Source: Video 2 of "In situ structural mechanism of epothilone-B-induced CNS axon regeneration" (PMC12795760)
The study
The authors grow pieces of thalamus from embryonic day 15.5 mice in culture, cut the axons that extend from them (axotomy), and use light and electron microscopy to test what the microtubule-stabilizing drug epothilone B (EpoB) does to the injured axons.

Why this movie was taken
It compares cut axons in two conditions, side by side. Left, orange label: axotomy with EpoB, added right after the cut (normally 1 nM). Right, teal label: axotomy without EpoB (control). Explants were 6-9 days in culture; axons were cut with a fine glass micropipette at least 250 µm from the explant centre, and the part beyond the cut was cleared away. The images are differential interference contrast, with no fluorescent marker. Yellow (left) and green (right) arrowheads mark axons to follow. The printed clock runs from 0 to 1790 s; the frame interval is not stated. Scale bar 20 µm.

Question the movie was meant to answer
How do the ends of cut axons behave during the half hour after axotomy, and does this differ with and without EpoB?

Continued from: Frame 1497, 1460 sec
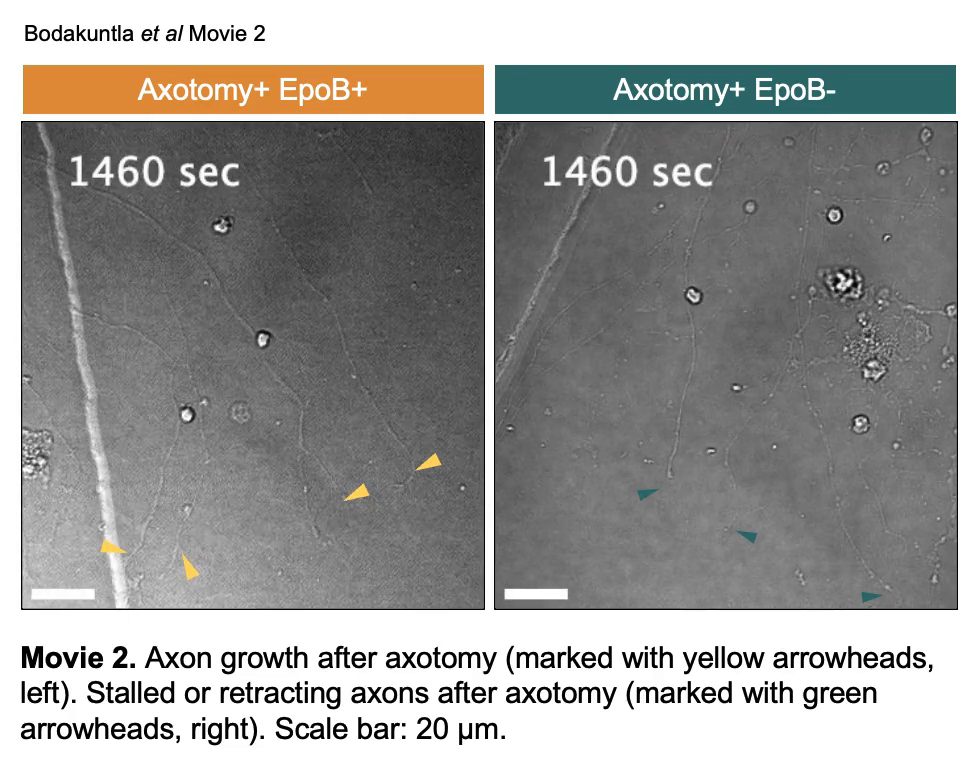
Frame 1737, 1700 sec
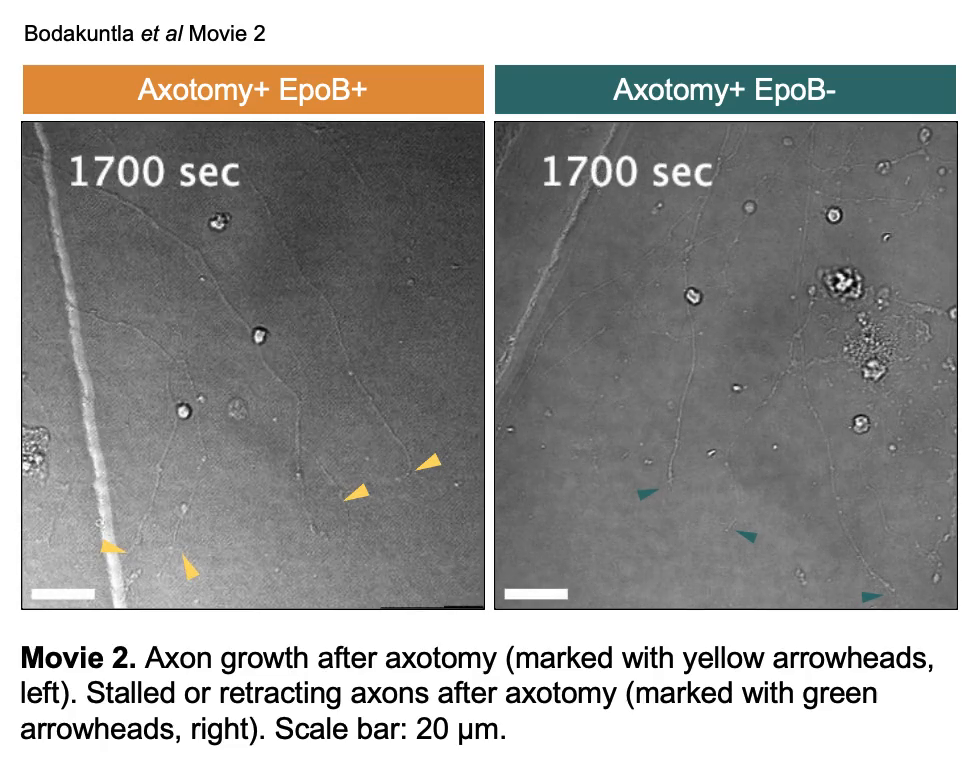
The rightmost EpoB-treated axon keeps exploring without net elongation. Its fine process has withdrawn by 1500 s; near 1540 s a new one reaches toward the neighbour while a second points away, and by 1700 s the turned end is again a compact club. Such repeated protrusion and withdrawal fits filopodia testing the substrate, probably driven by actin. The second treated axon from the left gains nearly 1 µm more, and the more central and leftmost axons keep their length. In the unmarked arm, the larger swelling along the shaft moves about 3.5 µm toward the cell body within roughly two minutes, so cargo still moves there although the end does not. The treated field drifts about 1.5 µm toward the explant, so gaps opening at the fixed markers are not retraction.

The leftmost control changes modestly: from about 1540 s short, fine protrusions of 1-2 µm appear at its blunt end. The untreated tip can therefore still reorganize, but it does not advance. The rightmost control's bulb slips back nearly 1 µm more, with a thin beaded strand running ahead of it, possibly membrane left attached as it withdraws. The middle control's end holds.

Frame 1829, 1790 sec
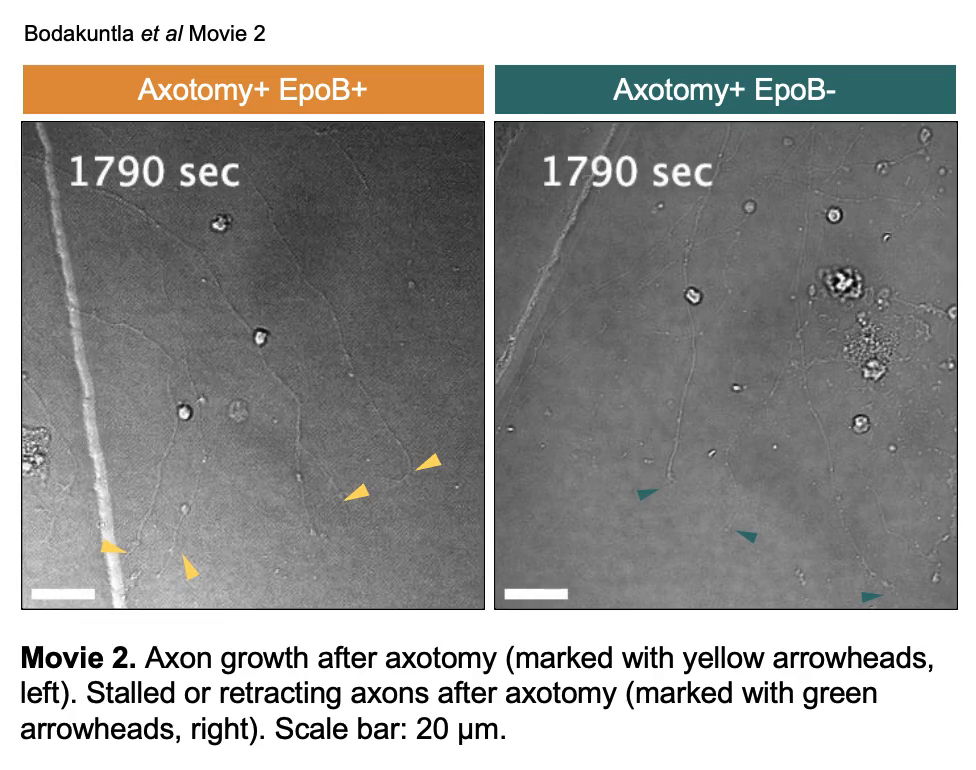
In the last 90 s the EpoB-treated axons keep the length they gained, and the rightmost tip again sends out a fine process. Its compact end re-extends a few micrometres toward the neighbouring axon, from a turned segment continuous with the shaft. The segment itself persists; the fine process at its end comes and goes, as a filopodium would. Actin-driven exploration with microtubules following would fit, but DIC cannot show either. The other treated ends show no clear change.

The controls also end without advance, but they are not all alike. The leftmost keeps its blunt end with short, changing protrusions, and the middle one keeps its end bead: both are stalled. The rightmost still carries its bulb, which now lies 5-6 µm behind where swelling gathered at its end around 700 s, with a thin strand ahead of it, so this axon has retracted. The end state agrees with the caption. Any role for stabilized microtubules is inferred.

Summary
A severed axon remains connected to its cell body and needs microtubules to support its shaft and deliver cargo. Regrowth also requires the resealed tip to organize protrusion and adhesion. DIC shows the resulting outlines, not these molecules.

All shafts stay continuous for half an hour. Measured against nearby debris, because the treated field moves about 6 µm toward the explant (most of it in one jump near 650 s), all four marked EpoB-treated axons lengthen. The second from the left advances about 8 µm in small steps, a bead at its tip. The more central right-hand axon sends out a fine process between about 460 and 720 s and ends about 10 µm longer. The leftmost extends roughly 6-8 µm, mainly between 580 and 900 s, until it meets a thick bright strand. The rightmost splays near 780 s, turns back toward its neighbour by 1260 s, and gains about 8-10 µm, with fine processes coming and going at its end.

Without EpoB, no marked axon lengthens. The leftmost tip draws back about 2 µm by 15 minutes and stays there, with short protrusions late on. The middle one holds its end. The rightmost gathers a round bulb by 840 s, which then slips back 5-6 µm in all.

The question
The movie answers this for these few axons: treated ends grow in bursts separated by pauses, while untreated ends stall (two) or retract (one). The best evidence is the steady advance of the second treated tip, the new process on the more central treated axon at 500-720 s, the turn of the rightmost by 1260-1320 s, and the rightmost control's bulb at 840 versus 1790 s. The average treated pace, near 0.3 µm per minute, is slow enough to be missed from one moment to the next. The direction agrees with the caption. With one field per condition and marked axons chosen by the authors, the movie cannot establish how large or general the effect is, or show that microtubule stabilization caused it. An unmarked treated arm that swelled at its end without advancing shows that growth with EpoB is not universal.

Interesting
1. The rightmost treated tip turns back toward its neighbour, then repeatedly extends and withdraws fine processes of up to 7-8 µm (1400-1790 s). I am confident of the turn; whether it is guided by contact is a guess. Membrane labelling with z-stacks, plus actin and EB3 imaging, would test this.

2. Cargo keeps moving in controls that do not grow. In the middle control a swelling travels about 20 µm toward the cell body between about 660 and 1050 s, and in the leftmost the swelling behind the tip moves back about 3 µm in the first two minutes, later splits, partly moves forward and disperses. Transport alone therefore does not seem enough to restart growth. I am confident of the movement, but not of what the swellings contain. Tracking labelled mitochondria or vesicles would help.

3. Treated tips lengthen with only small, brief splayed ends. Axons elsewhere can extend without a full growth cone, depending on context (PMC7347967), so growth here might rely on microtubule extension behind slender actin protrusions. In long-term cultures of other central neurons, longer retraction goes with poorer regeneration (PMC5779230), so preventing early retraction may itself matter. My confidence is moderate about the appearance and low about the mechanism. Fluorescent tubulin and actin, correlative electron tomography and low-dose actin inhibition would help.

